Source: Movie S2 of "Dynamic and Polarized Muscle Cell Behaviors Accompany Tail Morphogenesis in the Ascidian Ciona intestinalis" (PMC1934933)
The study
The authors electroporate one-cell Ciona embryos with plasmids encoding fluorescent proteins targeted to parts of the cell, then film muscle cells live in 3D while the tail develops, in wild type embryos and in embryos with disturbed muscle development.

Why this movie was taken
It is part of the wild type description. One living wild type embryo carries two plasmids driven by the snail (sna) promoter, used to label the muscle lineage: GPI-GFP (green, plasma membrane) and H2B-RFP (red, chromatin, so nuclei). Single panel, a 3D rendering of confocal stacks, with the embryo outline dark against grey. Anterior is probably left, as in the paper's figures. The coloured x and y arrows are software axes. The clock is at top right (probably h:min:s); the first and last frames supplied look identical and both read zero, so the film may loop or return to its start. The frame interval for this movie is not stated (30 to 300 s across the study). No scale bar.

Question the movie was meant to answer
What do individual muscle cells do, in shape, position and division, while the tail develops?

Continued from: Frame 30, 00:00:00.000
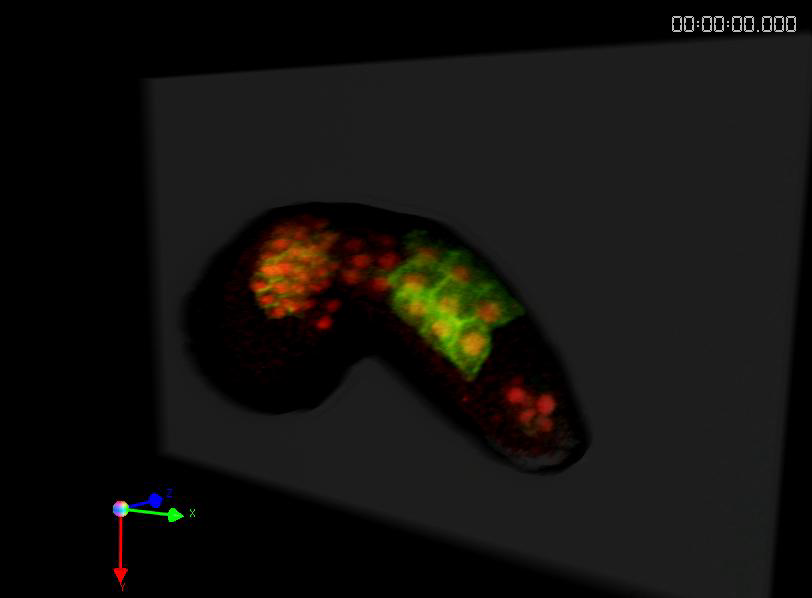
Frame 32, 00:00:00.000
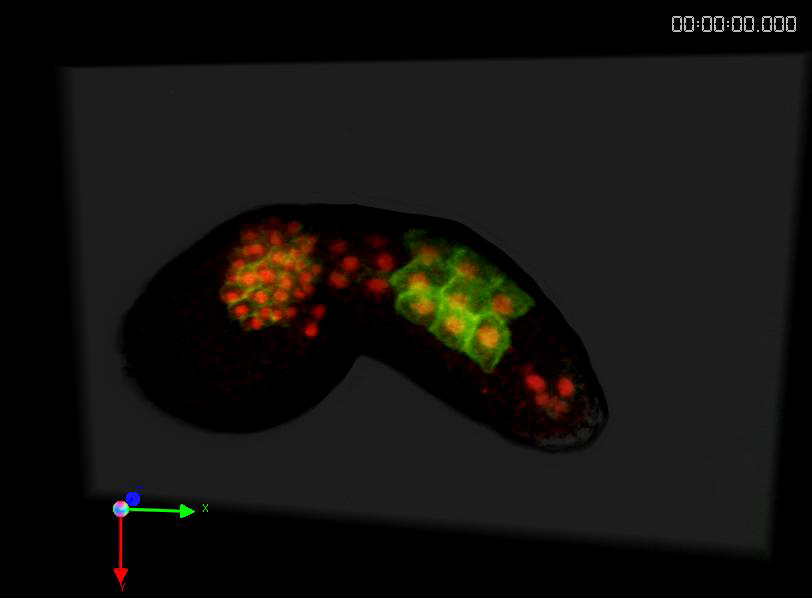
The muscle cells are still held at one developmental moment, with the clock at zero; the tail and trunk broaden only because the volume returns almost to its opening flank view. GPI-GFP borders sharpen around the same broad, closely fitted cells, again one round interphase H2B-RFP nucleus each, so nothing has elongated, divided or changed neighbours.

The dorsal muscle cells stay dimmer even near face-on, and their nuclei are fainter too, as are the dorsal tail-base nuclei. Both markers fall together, and from the opposite face the dorsal and ventral patch nuclei were equally bright, so the band most likely curves away in depth around the flank; the dorsal tail-base nuclei recovered only partly and may also carry less marker.

The presumed mesenchyme resolves into twenty or more small, separate cells, with GPI-GFP between their nuclei. The two ventral outliers remain a distinct pair. In Ciona, known lineage work gives two heart precursors per side, sisters of anterior tail muscle (PMC6589888), so their number modestly supports that identity, but no migration is shown.

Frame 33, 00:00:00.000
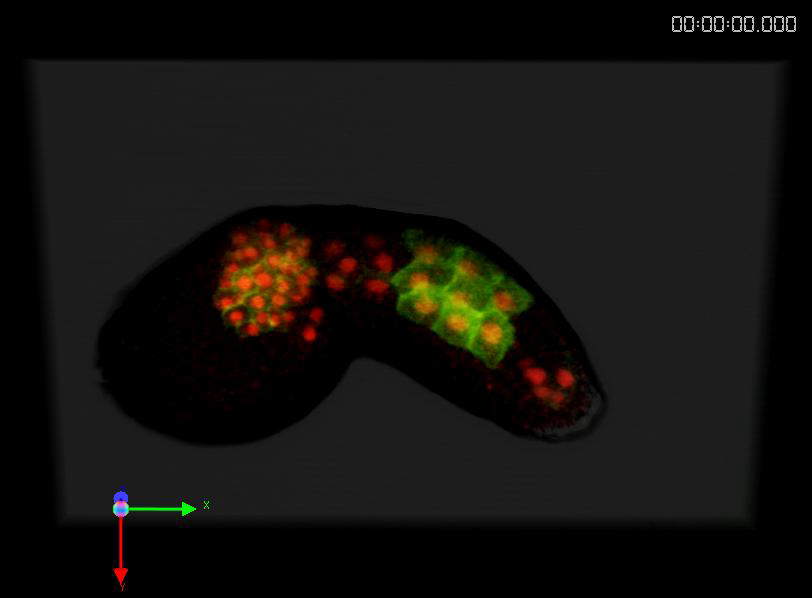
The muscle cells complete the turn unchanged. The clock still reads zero and the opening flank view returns, so these frames capture the band before elongation and cannot answer how its cells change shape, move or divide.

Face-on again, the eight GPI-GFP-rich cells lie in roughly three staggered rows along the tail, with three dorsal, two middle and three ventral cells. This tiling resembles the three rows known in Ciona tail muscle, and it suggests that later lengthening could come largely from stretching each cell. With the six spaced tail-base nuclei, they make fourteen, matching the primary-lineage muscle cells known per side (PMC8688927), but no lineage is traced here. The dorsal cells are dimmer from this face only, which fits the sheet curving around the flank rather than a lower plasmid dose.

GPI-GFP outlines some presumed mesenchyme cells around single, small nuclei, whereas the two ventral outliers show nuclei without resolved borders. Their heart-precursor identity stays a guess.

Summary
Ciona tail muscle is built from a small, fixed set of mononucleate cells. In other work, 18 lie on each side of the notochord, 14 primary and 4 secondary, after a last division at the neurula stage (PMC8688927). The opening third of this movie holds one tailbud embryo at time zero while the volume makes a full turn. Eight GPI-GFP-rich muscle cells form a closely fitted patch of broad polygons in about three staggered rows, each with one round interphase H2B-RFP nucleus. They probably form a single-layered sheet curving around the flank: the dorsal cells look dim from one face but as bright as the ventral ones from the other. No opposite band is resolved in this turn, but the stack is shallower than the tail is thick, so this is weak evidence for mosaic labelling. Small, crowded trunk cells are probably mesenchyme. All apparent changes in this turn come from viewpoint, depth blur and veiling. The film then runs through about 64 min of development, and a second turn shows the end state. As the tail extends, the same patch becomes more than twice as long, its cells and nuclei draw out along the tail, and it still holds eight nuclei.

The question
The opening turn gives only the starting state, but the rest of the movie answers much of the question. For shape, broad polygons become long cells: the patch lengthens about 2.4-fold in projection with little change in width. For position, the cells stay in a tiled band of about three rows, so lengthening comes largely from stretching each cell. Small neighbour shifts cannot be excluded, because GPI-GFP brightens and blurs the borders. For division, eight patch nuclei at the start remain eight at the end, and I saw no mitotic chromatin in them in the frames examined, sampled about every 2.4 min; this fits the known early exit from division.

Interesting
First, six tail-base nuclei carry H2B-RFP with little GPI-GFP at first, and the bright patch ends along cell borders. Later they gain faint membrane outlines and elongate with the band, and the paper's nuclear-tracking movie, apparently of the same embryo, follows two of them as muscle. They are therefore very probably anterior muscle. The eight bright cells match the known B7.4 clone in number; I am moderately sure of a clonal boundary, not of the clone's name. Lineage tracing from the 64-cell stage would test it.

Second, two small nuclei begin beside the presumed mesenchyme, move away from it into the ventral trunk, and lie in a group of about six by the end. This fits the known migration of heart precursors, two per side (PMC6320373, PMC6589888), but six exceeds four, so divisions or other cells must contribute. Confidence is moderate. A Mesp reporter would test this.

Third, in the second turn a dimmer row of GPI-GFP-outlined cells with nuclei lies deeper along the ventral side of the tail. It is probably opposite-flank muscle, brought within reach as the tail thinned or as its signal rose. The tail-tip nuclei also lie at several depths; larger ones could be secondary-lineage muscle and smaller ones nerve cord or opposite-side cells, with low to moderate confidence. Muscle and neural markers with deeper imaging would separate these.

